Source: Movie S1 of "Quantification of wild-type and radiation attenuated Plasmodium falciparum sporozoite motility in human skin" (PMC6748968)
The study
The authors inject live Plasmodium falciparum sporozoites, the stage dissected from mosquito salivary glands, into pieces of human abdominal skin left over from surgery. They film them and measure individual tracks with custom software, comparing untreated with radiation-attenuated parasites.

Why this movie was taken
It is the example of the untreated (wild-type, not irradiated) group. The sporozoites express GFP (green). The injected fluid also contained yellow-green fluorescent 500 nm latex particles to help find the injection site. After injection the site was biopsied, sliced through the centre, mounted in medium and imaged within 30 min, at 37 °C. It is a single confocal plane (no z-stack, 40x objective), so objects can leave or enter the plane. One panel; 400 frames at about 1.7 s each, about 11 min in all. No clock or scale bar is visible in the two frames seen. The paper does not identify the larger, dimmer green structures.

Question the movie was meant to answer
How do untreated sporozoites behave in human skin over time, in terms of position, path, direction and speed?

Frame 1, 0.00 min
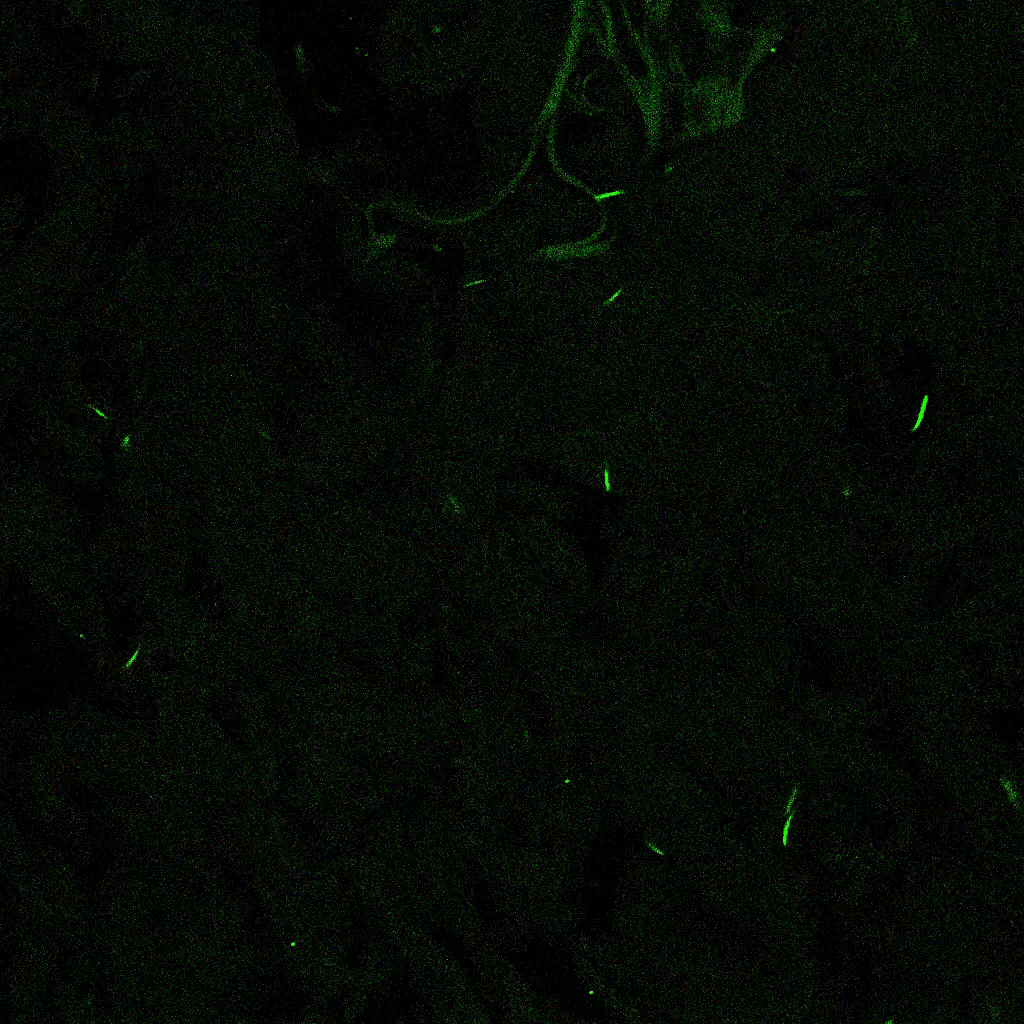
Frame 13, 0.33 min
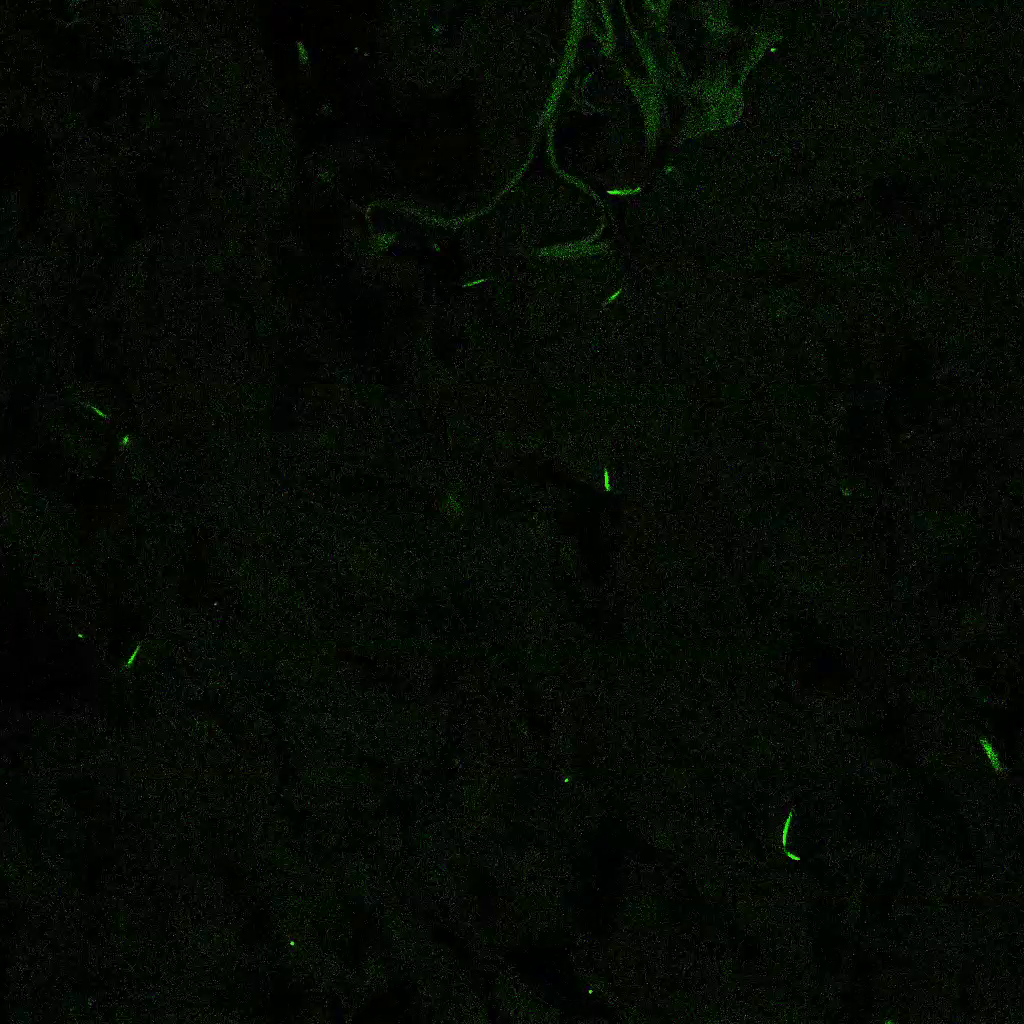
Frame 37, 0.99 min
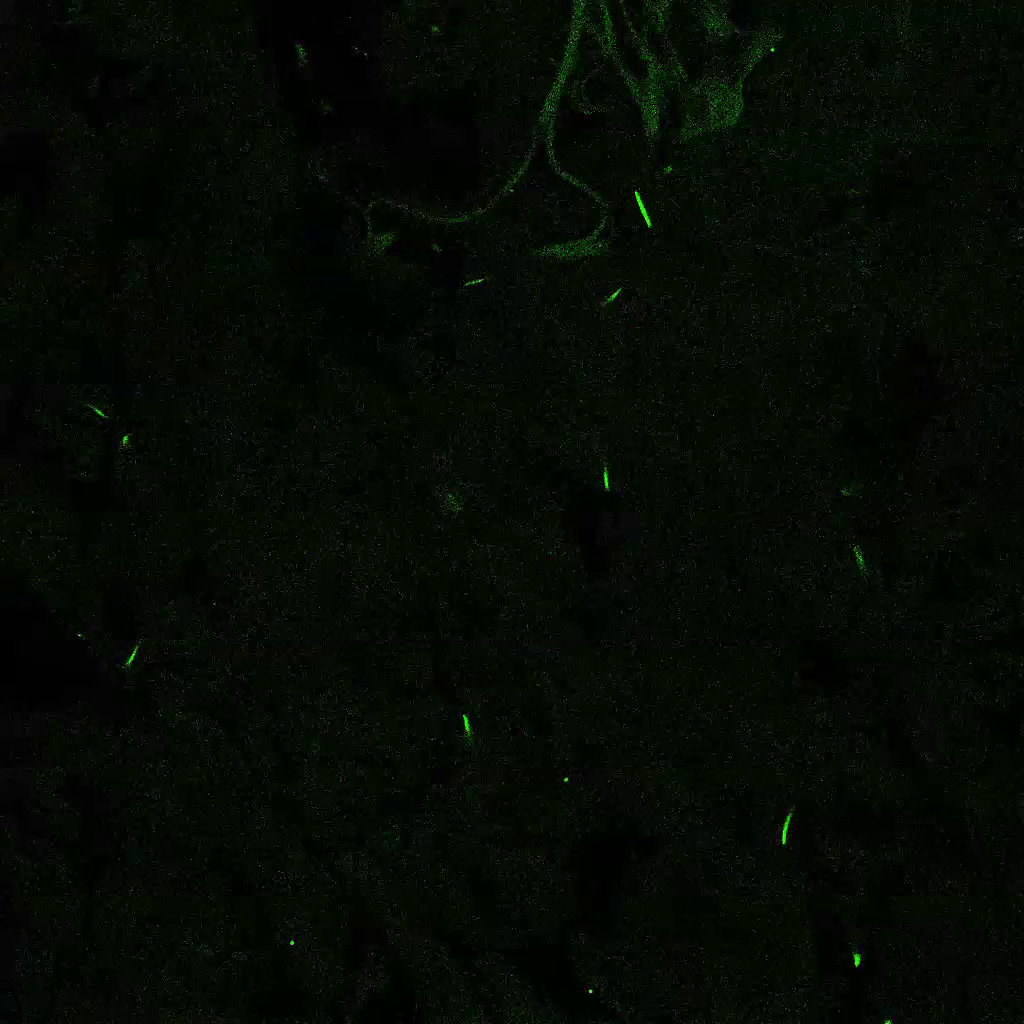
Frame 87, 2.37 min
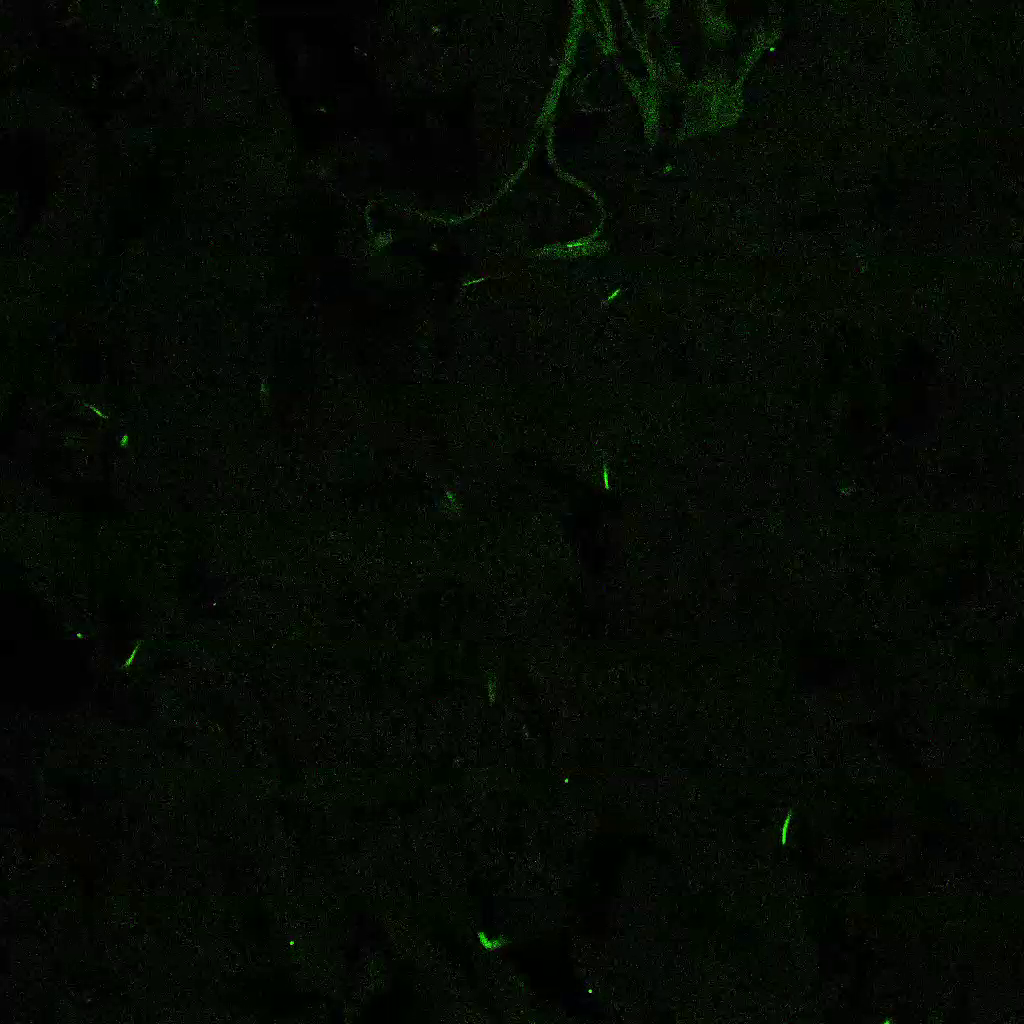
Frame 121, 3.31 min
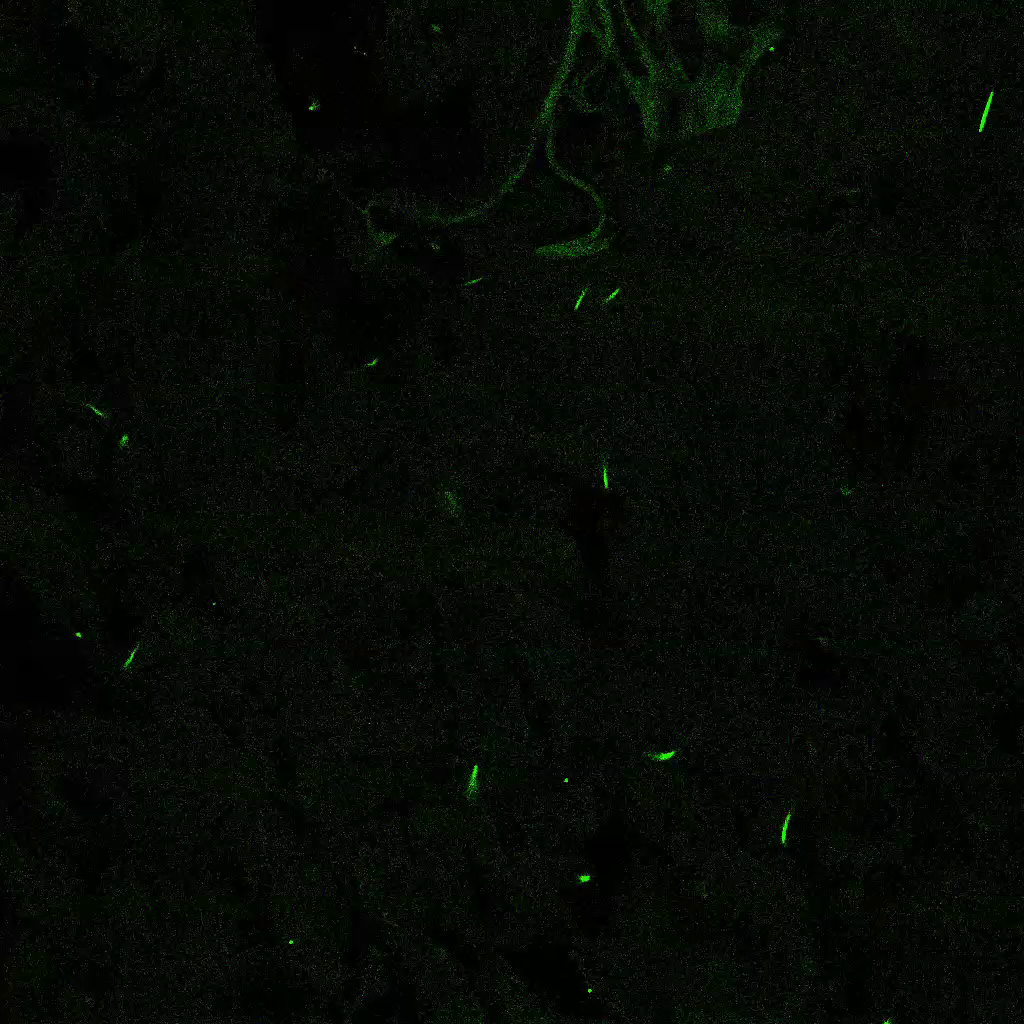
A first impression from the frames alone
Successive gliders use a similar corridor with the same heading. Seen: three parasites travel inward and upward near the right edge, at about 0 to 1 min, 4.6 to 5.4 min and 5.4 to 5.95 min. The second and third paths lie within roughly a body length of each other and cross. The first runs roughly parallel, about two body lengths to one side. The faint parasite leaving the right-hand gap also heads upward. The notes say headings are unshared, which holds for the whole field but may hide local alignment. Inference: a fibre bundle or cleft may act as a track, or a trail of shed adhesins or loosened matrix left by one parasite may ease the next one's passage.

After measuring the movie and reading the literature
Malaria parasites share tissue lanes, both ways
In one movie of human skin, most gliding malaria parasites lined up with the visible grain of the tissue, but neighbours went in opposite directions as often as in the same one, which fits guidance by tissue structure better than one parasite following another.

The first reader saw three sporozoites enter in turn near the right edge with one heading. That is correct: 120, 127 and 109 degrees at frames 1-46, 164-195 and 195-224. They share a strip rather than a path. The second runs about one body length from the first, and the third crosses both. Drift is about 4 pixels over the movie.

Why do they agree? The decisive tests were not possible: collagen was not imaged, trails were not labelled, and glass was not analysed. What can be tested is geometry. A useful trail should make later parasites retrace it. Here the paths cross, the second user is the slowest although the third is the fastest, and close encounters in this movie are no more common than after random shifts (p 0.13). Tissue guidance should set an axis but leave the direction free. Among 28 parasites the shared axis is strong (axial order 0.50, p<0.001) and a shared direction absent (0.08, p 0.79). Of 19 close pairs, 7 are aligned the same way, 7 the opposite way and 5 not aligned. Three parasites agreeing on a fixed axis is then a one-in-four event. Against this, at 50-100 pixels 64% of segment pairs share a heading, so a common source at the right edge may contribute.

The tissue is visible once moving parasites are removed: bundles separated by dark clefts. In this movie 15-18 of 28 parasites are closely aligned with the local grain, against 7-9 expected (p 0.001 or less), even when tracks are shifted only 60-150 pixels. That bundles are collagen, or cause the alignment, is inference.

The repeat is incomplete. In S3, 16 irradiated parasites share an axis but no direction, yet the grain fit is uncertain (p 0.03-0.12) and close pairs are 4 same to 1 opposite. S2, with 13, has no field-wide axis, and its background is too compressed to judge, although two long neighbours run in opposite directions.

The source paper plots the pattern without discussing it. Fig 1B uses this field, and Supplementary Fig S1e, apparently the same location, shows dense parallel tracks without direction of travel. Structural guidance of sporozoites is known from mouse skin and pillar arrays, with collagen fibres left open (PMC3116815).

So the corridor is real and ordinary in kind. What remains new is modest: in one movie, an axis tied to visible tissue grain without a shared direction. Collagen imaging with more tracks per bundle would decide it.

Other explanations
Trail or pre-cut tunnel left by an earlier parasite (about 8%). For: tracks 2 and 3 share ground within a minute; the third user is the fastest; in S2, close encounters exceed shifted tracks (p 0.02), though not rotated ones (p 0.19). Against: paths cross rather than coincide, the second user is slowest, encounters in the main movie are not above chance (p 0.13), and half the aligned neighbours are opposite. No direct trail test was possible: shed CSP/TRAP is not labelled, and three users are too few to compare speeds.
Common source or directional cue (about 15%). For: all three enter from the same edge; polar alignment is 0.26 at 50-100 px; S3 pairs are 4 same, 1 opposite. Against: polar order is nil across the field (0.08, p 0.79).
Chance direction on a fixed axis: three agreeing has probability 1/4 (arithmetic). This complements guidance.
Drift, flow or codec artefact (below 5%): drift is about 4 px in 11 min while parasites move hundreds of pixels.

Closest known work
Nearest: PMC3116815 (passages read): structural constraints can guide P. berghei sporozoites in mouse skin and pillar arrays. Same principle. It leaves collagen fibres as an unexcluded contribution; it is a rodent parasite. Left as new: a per-parasite comparison with the local tissue grain in human skin, and the even split of directions, in one movie.
PMC12606807 (passages read): 2025 review; fibre alignment 'should also be considered'. It lists a paper on CSP trails left by gliding sporozoites.
PMC4594146 (passages read): sporozoites glide parallel to and around blood vessels in mouse skin; vessels, not matrix.
PMC8033522 (passages read): more regular paths in synthetic gels than in skin, possibly because of mixed matrix and fibres.
PMC8033530, PMC10205706 (keyword look only): no relevant hit.
PMC8956187 (abstract only): single mammalian cells reinforcing fibre cues; only an analogy for a trail.

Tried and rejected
My first claim that S3 repeats the grain fit (p 0.002-0.005) is withdrawn: after masking bright objects and counting parasites it is p 0.03-0.12. The S2 grain fit is not counted (codec blocks, weak against near shifts). A mean background was replaced by a 40th-percentile one, since parasites could print their own paths into it. S3's local-pair score of 0.67 is inflated by fragments and dropped. A steady gain in speed for later users is not seen (7.2, 3.9, 11.3 px/frame), but three is too few to exclude it. More overlap than chance: not in the main movie (p 0.13); in S2 against shifts only (p 0.02).

